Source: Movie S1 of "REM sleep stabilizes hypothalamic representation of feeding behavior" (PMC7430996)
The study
The authors record and perturb inhibitory (vgat-expressing) neurons of the lateral hypothalamus (LHvgat) in freely behaving male vgat-IRES-Cre mice, across feeding and sleep.

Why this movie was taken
It is a representative recording from one GCaMP6s mouse during free-feeding (29.7 cm square arena; corners with food, bedding, nesting material or nothing) and sleep (home cage) sessions. Top left: miniature-microscope view through a GRIN lens, three neurons outlined; GCaMP6s brightens when calcium rises. Top right: their normalized ΔF/F traces (baseline-subtracted, in noise units), with lines for food-quadrant position and feeding in the feeding session; orange text is the authors' classification of each cell. Bottom left: video tracking. Bottom right: sleep-state line (gray), EEG (blue), EMG (dark red). The yellow vertical line is presumably the current time; the two plots span different time windows. Played at 4x; the printed clock (s) runs from about 1749 to 4759, apparently with jumps between excerpts. No scale bar.

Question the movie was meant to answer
How does the activity of individual LHvgat neurons relate to the animal's behaviour and sleep-wake state?

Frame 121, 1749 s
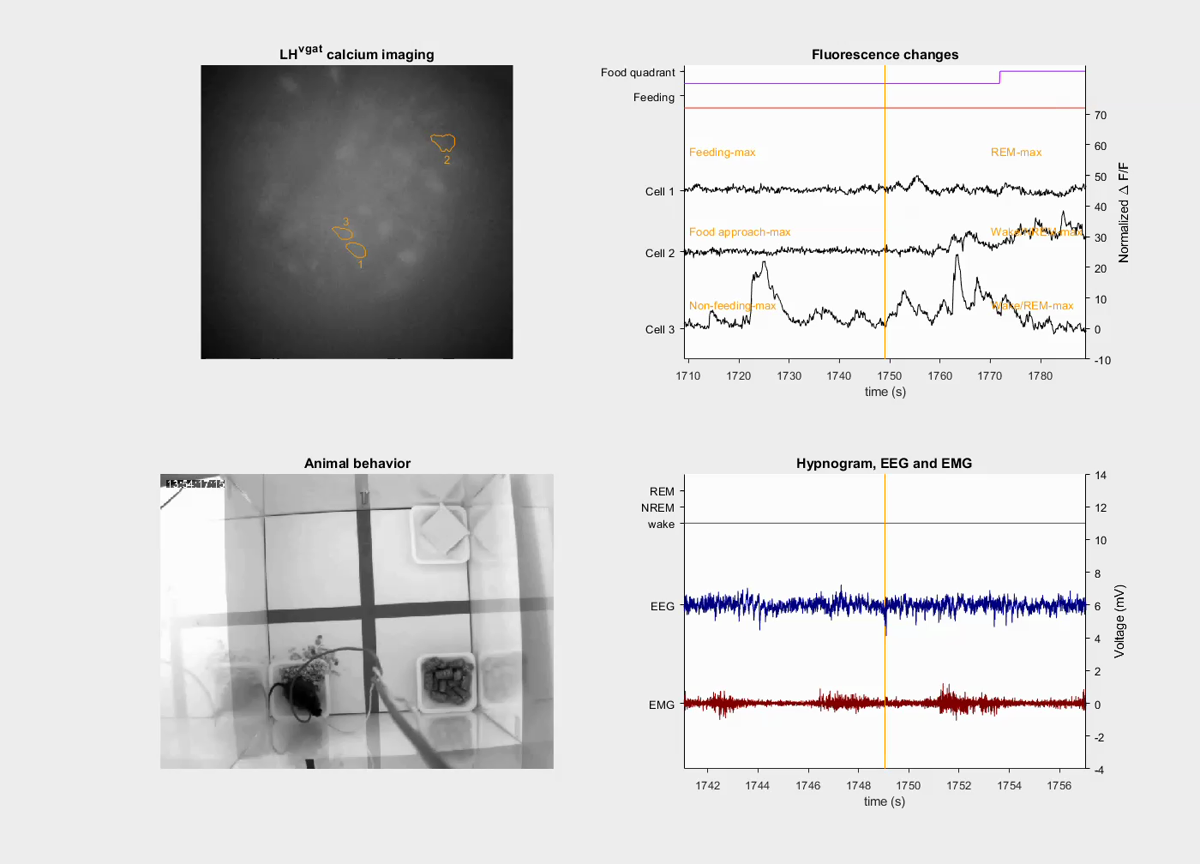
The lateral hypothalamus holds intermingled GABA-releasing neurons (LHvgat) that inhibit targets elsewhere in the brain. In other work, stimulating this population increases eating and wakes mice from NREM, though not from REM (reviewed in PMC7946974). Because artificial stimulation drives many cells together, it cannot show whether the same neurons normally serve both functions. Here GCaMP6s reports calcium, a slow proxy for spiking, in three individual cells, to be compared across food seeking, eating, waking, NREM and REM. The authors' labels (cell 1 feeding-max and REM-max; cell 2 food approach-max and wake/NREM-max; cell 3 non-feeding-max and wake/REM-max) are conclusions from the whole recording, not something this moment shows.

Right now the mouse is awake and not engaged with food. It is in a corner tray of loose material, probably bedding, while the pellets lie in the neighbouring corner and both the food-quadrant and feeding lines are low. Its hypnogram reads wake, with muscle tone broken by brief EMG bursts, as expected from intermittent movement. Cells 1 and 2 are near baseline. Cell 3 is also low at this instant, but it fired a large transient about 25 s earlier, away from food. Cells 1 and 3 are neighbours yet differ in recent activity, so wakefulness alone does not recruit these neurons uniformly.

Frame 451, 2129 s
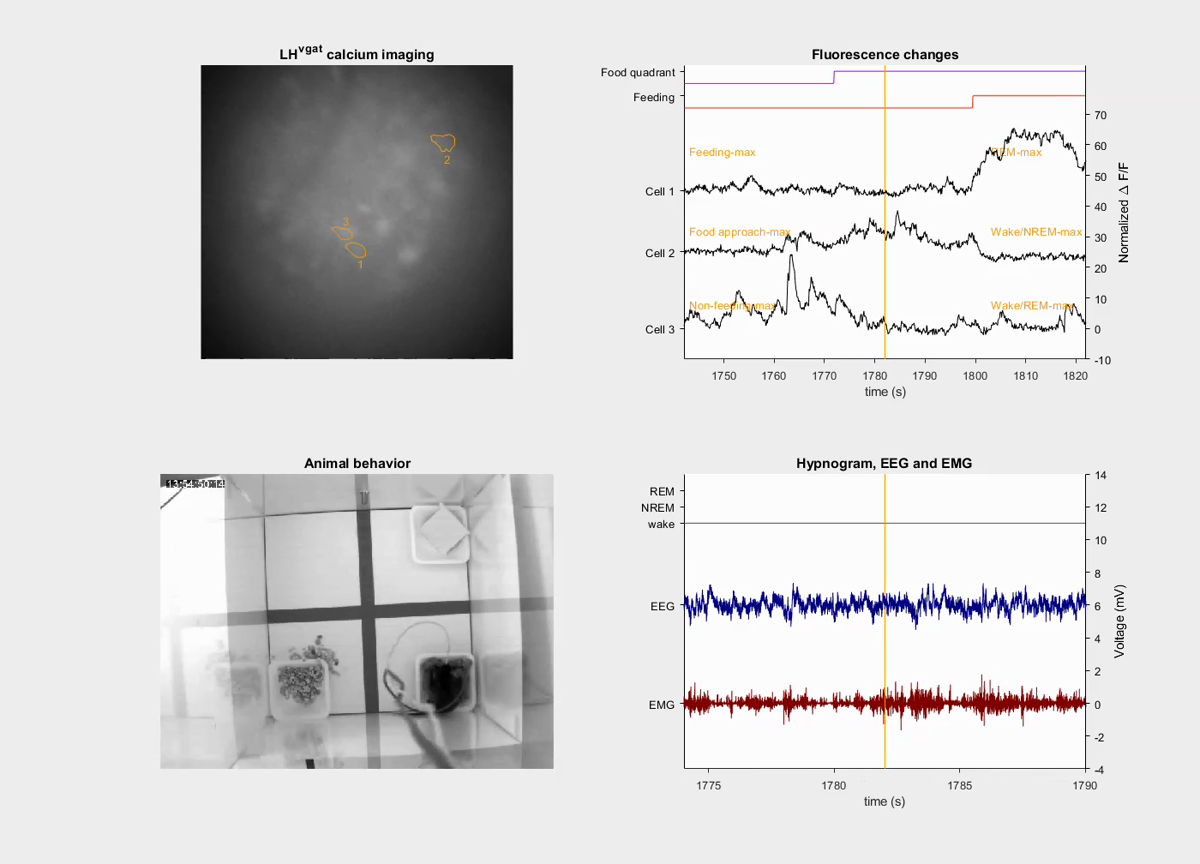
The mouse has switched from exploring bedding to approaching food, and the active LHvgat cells have changed with it. By the plots' own clock only about 33 s have passed (now 1782 s). Cell 3 fired its largest transient of this stretch near 1763 s, still in the bedding corner, then stepped down through smaller ones (1767 and 1773 s) to baseline on the pellets. Cell 2 rose about 5 units from about 1762 s, some 10 s before food-quadrant entry at 1772 s, sagged to about 27 during the crossing, then climbed again to about 33-35 on the food tray.

The early step may reflect food-seeking drive or orienting, but movement or arousal could explain it, since EMG activity increased from about 1757 s. The second climb, after the crossing, is harder to attribute to locomotion. Cell 1 stays flat: being at food is not enough to recruit it before eating, as the feeding line is still low.

Other LHvgat elements join in: the whole field brightens by about 25% as the mouse reaches the tray (about 1773 s), with smaller flares during earlier movement. Cell 2's trace does not peak with that flare, so its climb is not just shared glow. EEG and hypnogram remain awake, so this switching occurs within one vigilance state.

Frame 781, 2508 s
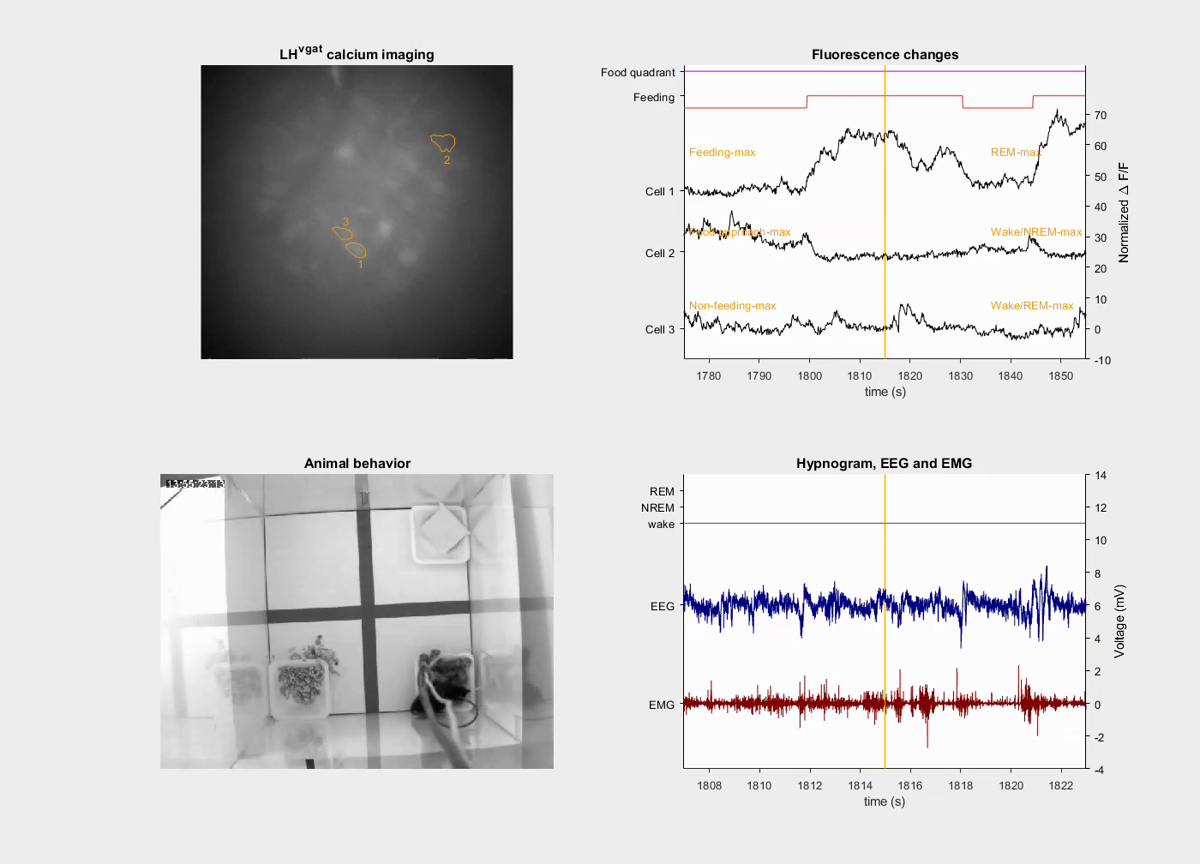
The mouse has moved from approaching food to eating it, and activity has passed from cell 2 to cell 1. By the plots' clock it is now 1815 s, about 15 s into a feeding bout. Cell 2 peaked near 1785 s and sagged while the mouse stayed at the tray. It rose slightly just before the bout, then fell within 2–3 s to slightly below its pre-approach level. Cell 1 climbed from feeding onset by roughly 20 noise units over about 8 s and has since held a plateau. Cell 3 stays low apart from small bumps.

The change reaches beyond the three outlined cells. A large unlabelled neuron brightened at feeding onset (about 1800-1805 s) and has been rising again since about 1814 s, while another beside cell 3 dimmed as eating became established.

A climb slower than GCaMP6s onset suggests sustained, building firing in cell 1. Its tight start at eating fits taste, oral sensation or chewing better than gut feedback, which would lag. General arousal is unlikely, because wakefulness and EMG bursts preceded it. The trace beyond the time line supports this: cell 1 returns near baseline after the bout and rises again with the next. Eating may actively inhibit cell 2, or its approach drive may simply end.

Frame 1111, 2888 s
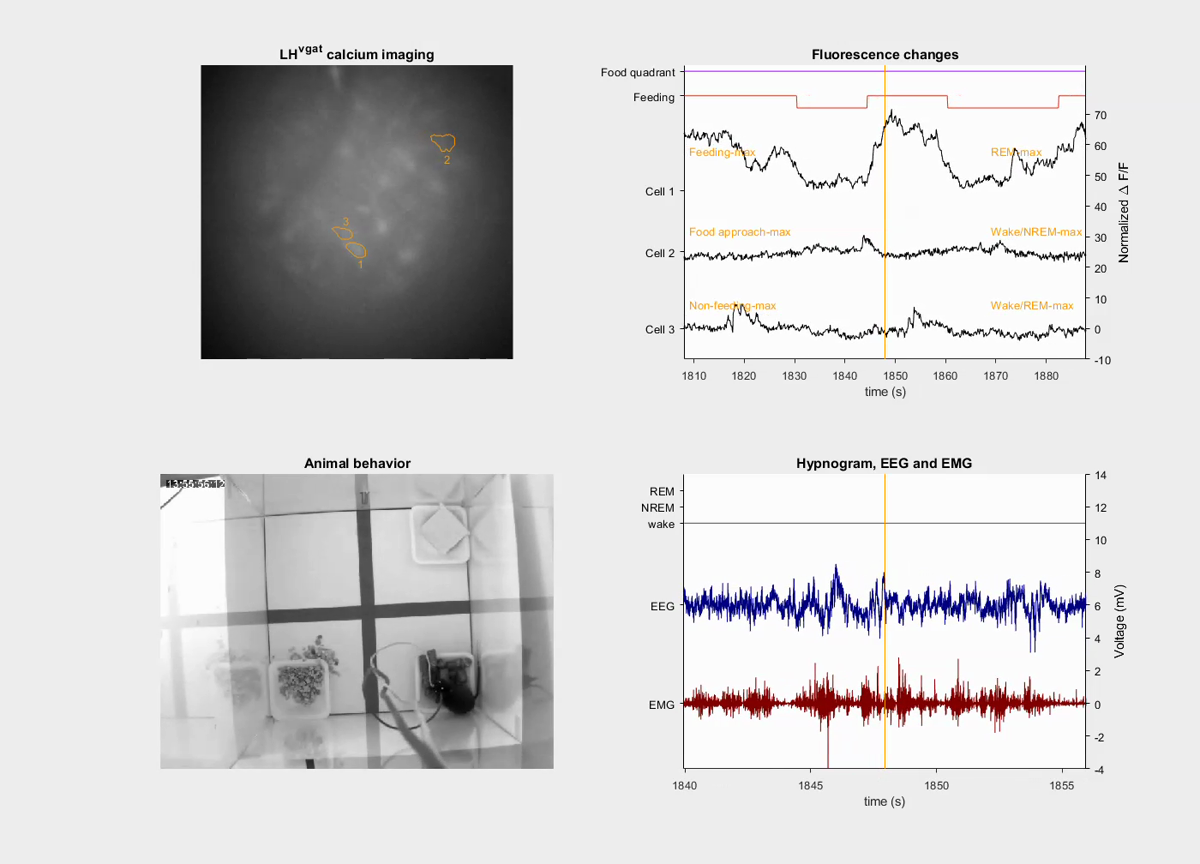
The mouse stopped eating and then started again without leaving the food quadrant, and cell 1 followed eating rather than the presence of food. The plots' clock now reads 1848 s. Cell 1 began declining at about 1817 s, well before the bout was scored as over (1830 s), rallied partly, then stayed near baseline through the 14 s pause. It rose again as the second bout began, climbing about 20 units in roughly 4 s, so the slower first climb is not a fixed property of this cell. EMG also quietened from about 1817 to 1829 s, so eating may have slackened: cell 1 may track biting, chewing or taste intensity rather than a simple on/off state.

Muscle activity alone is an unlikely cause: a burst of body movement near 1836 s and mild EMG bursts at 1840–1843 s left cell 1 flat. The large unlabelled neuron did the opposite of cell 1, peaking around 1816-1824 s as cell 1 sagged, so eating-related cells are not driven in unison.

Cell 2 crept up during the pause, peaked about a second before bout onset and fell again, repeating its earlier pattern on a smaller scale, perhaps because little approach was needed. Cell 3 fired a modest transient of about 7-8 units near 1818-1820 s during scored eating, so "non-feeding-max" is a preference, not exclusivity.

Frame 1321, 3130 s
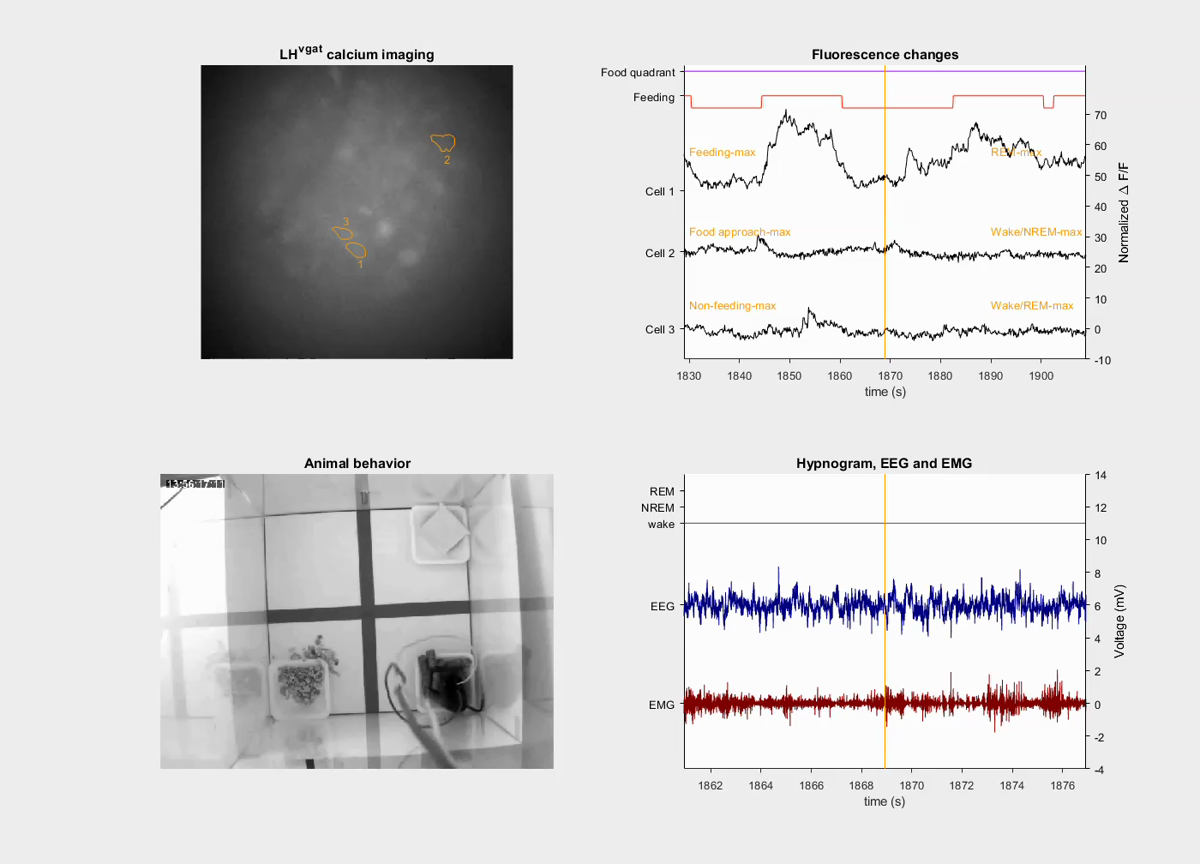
The mouse finished its second eating bout and paused on the food tray, and cell 1 switched off again although food remained underfoot. On the plots' clock (now 1869 s), cell 1 peaked near 1850 s, stayed high until about 1858 s, then dropped to baseline by about 1863 s, straddling the scored end of eating at 1860 s.

EMG now separates from cell 1 in both directions. Bursts stopped near 1855 s while cell 1 held its signal for about 3 s, and muscle activity resumed around 1861 s as the cell went quiet. Probably the mouse sat still chewing, so oral or taste input could sustain firing without much recorded muscle movement.

My earlier tight link to scored eating needs loosening: beyond the time line, cell 1 jumps near 1873 s, some 9 s before the next scored bout, perhaps from unscored nibbling or anticipation. Cell 3 again fired a small transient during eating, near 1854 s. Cell 2 barely changed. The large unlabelled neuron brightened as the EMG fell silent (about 1854 s) and stayed raised past the end of the bout, as it did late in the first, so it may follow a quiet, late phase of eating rather than biting.

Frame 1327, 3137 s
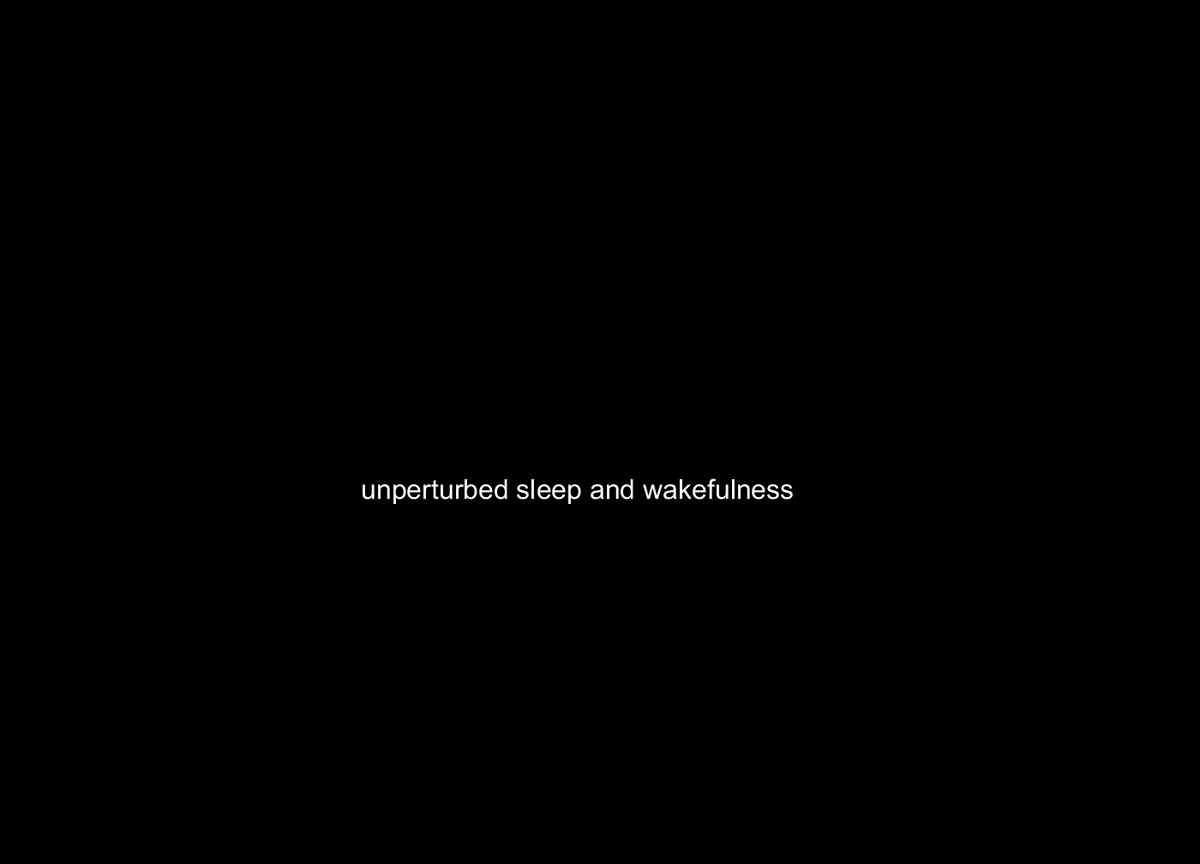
The feeding session ends here and the recording moves to undisturbed sleep and waking. No cell, EEG or EMG is shown, so nothing can be said about activity across the break, and how cell 1's last rise on the food tray relates to what follows is unknown.

The change of session sets up a useful test. So far every comparison was made within wakefulness, where eating, movement and arousal overlap. In REM sleep, known from other work for an activated, theta-rich EEG with muscle atonia, a mouse neither eats nor chews. If cell 1 is active then, as its REM-max label implies, oral input cannot be its only drive, and internally generated input would have to recruit it.

The other labels add predictions. The neighbours 1 and 3, which differ around feeding, may both be active in REM, while cell 2, labelled wake/NREM-max, should fall quiet. In other work, bulk calcium in these GABA neurons is highest in REM (PMC7946974). These remain predictions until the sleep traces appear.

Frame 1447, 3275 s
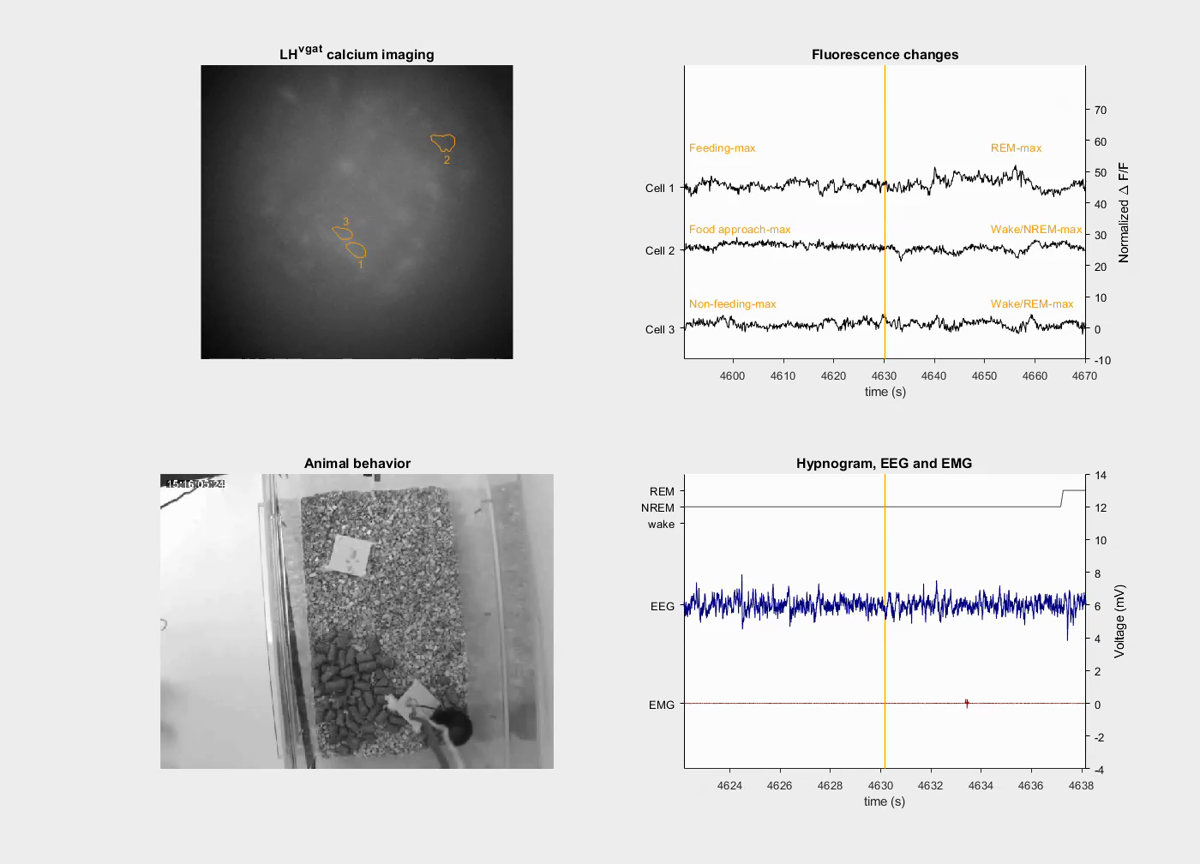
The mouse is now asleep in the home cage, curled beside nesting material and food, and all three LHvgat cells are quiet. At 4630 s on the plots' clock it is scored as NREM. The curled posture and nearly silent EMG set this apart from waking more than EEG size does, since the waves are no larger than during feeding. Cell 2 sat only about 2 units above its current level around 4600–4615 s, so NREM is not strongly recruiting it here. Pellets lie nearby, but a sleeping mouse is not seeking them, so this is no test of cell 2's approach response. The tissue also sits about half a cell body away from the outlines drawn in the feeding session, so the plotted traces are safer here than brightness inside the outlines.

Beyond the time line, REM is scored from about 4637 s, and cell 1 rises from about 4640 s, by 2-3 units on average with higher peaks, easing near 4658 s. The EMG shows only one twitch, before REM, so chewing is an unlikely cause; internally generated drive is more plausible. The rise is far below the roughly 20 units seen in eating, so my REM prediction gains only tentative support. Cell 2 dips briefly near 4633 s, at the twitch; one coincidence cannot show why. Cell 3 shows no clear REM step.

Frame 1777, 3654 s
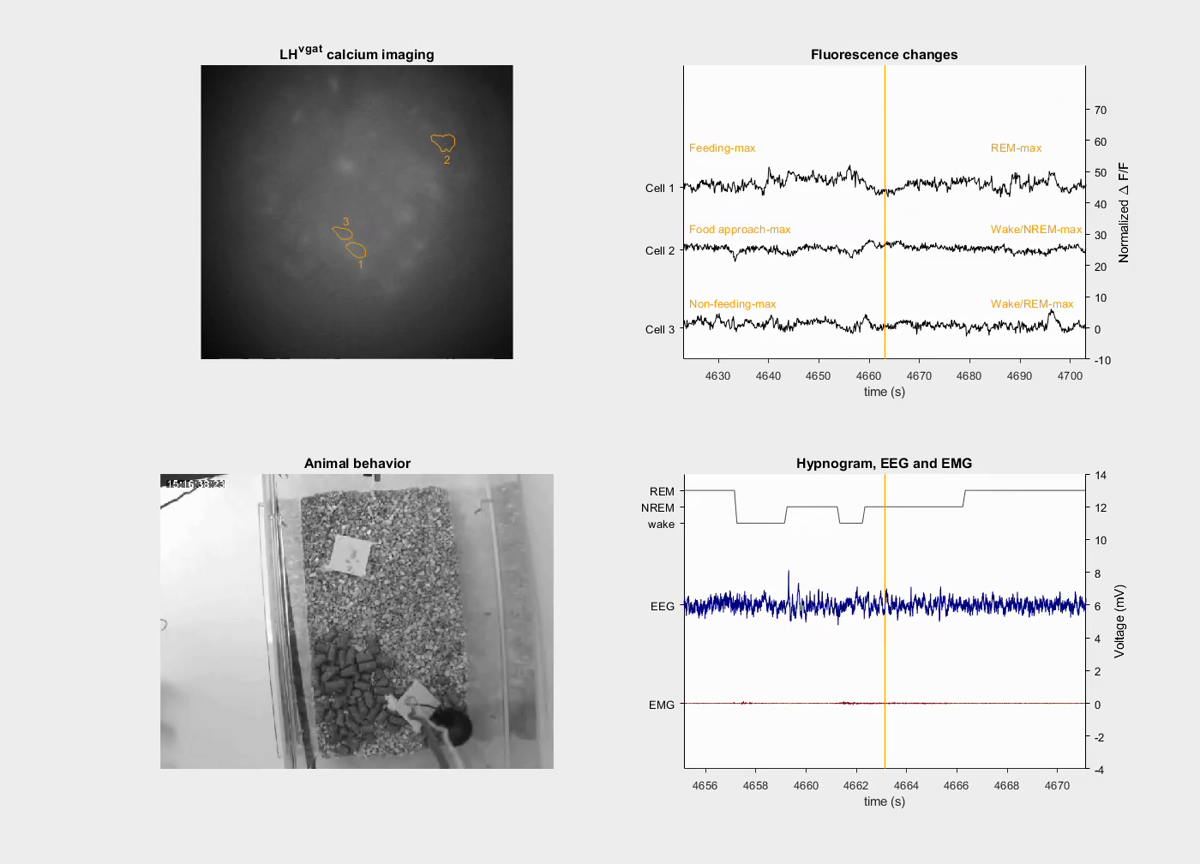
The mouse has passed through about 20 s of REM (4637–4657 s) and out again, by two brief awakenings with intervening NREM, never leaving its curled posture. Cell 1's trace averages about 2 units above NREM during REM, then falls about 5 units within some 5 s around its end, as faint EMG activity returns. That fits internally generated excitation in REM, weaker than its eating input, and argues against movement as its drive.

The LHvgat field as a whole also flares, in the miniscope view around 4634-4638, 4643-4648 and 4657-4661 s, then dims with the awakenings. This is probably out-of-focus neurons and processes. Cell 2's trace is almost its mirror image, running about 3 s ahead of the miniscope view, so its late-REM dip and 4-5 unit gain afterwards probably reflect background subtraction rather than its own firing. That offset also blurs exact timing between cells and sleep state.

The large unlabelled neuron brightened strongly just before scored REM and faded by about 4652 s, while cell 1 stayed elevated, so REM recruitment differs between cells. By position it is probably the one that brightened in eating, and its change is similarly large in both. Cell 3 shows only a small bump near 4659 s. REM is scored again from 4666 s, offering a repeat test.

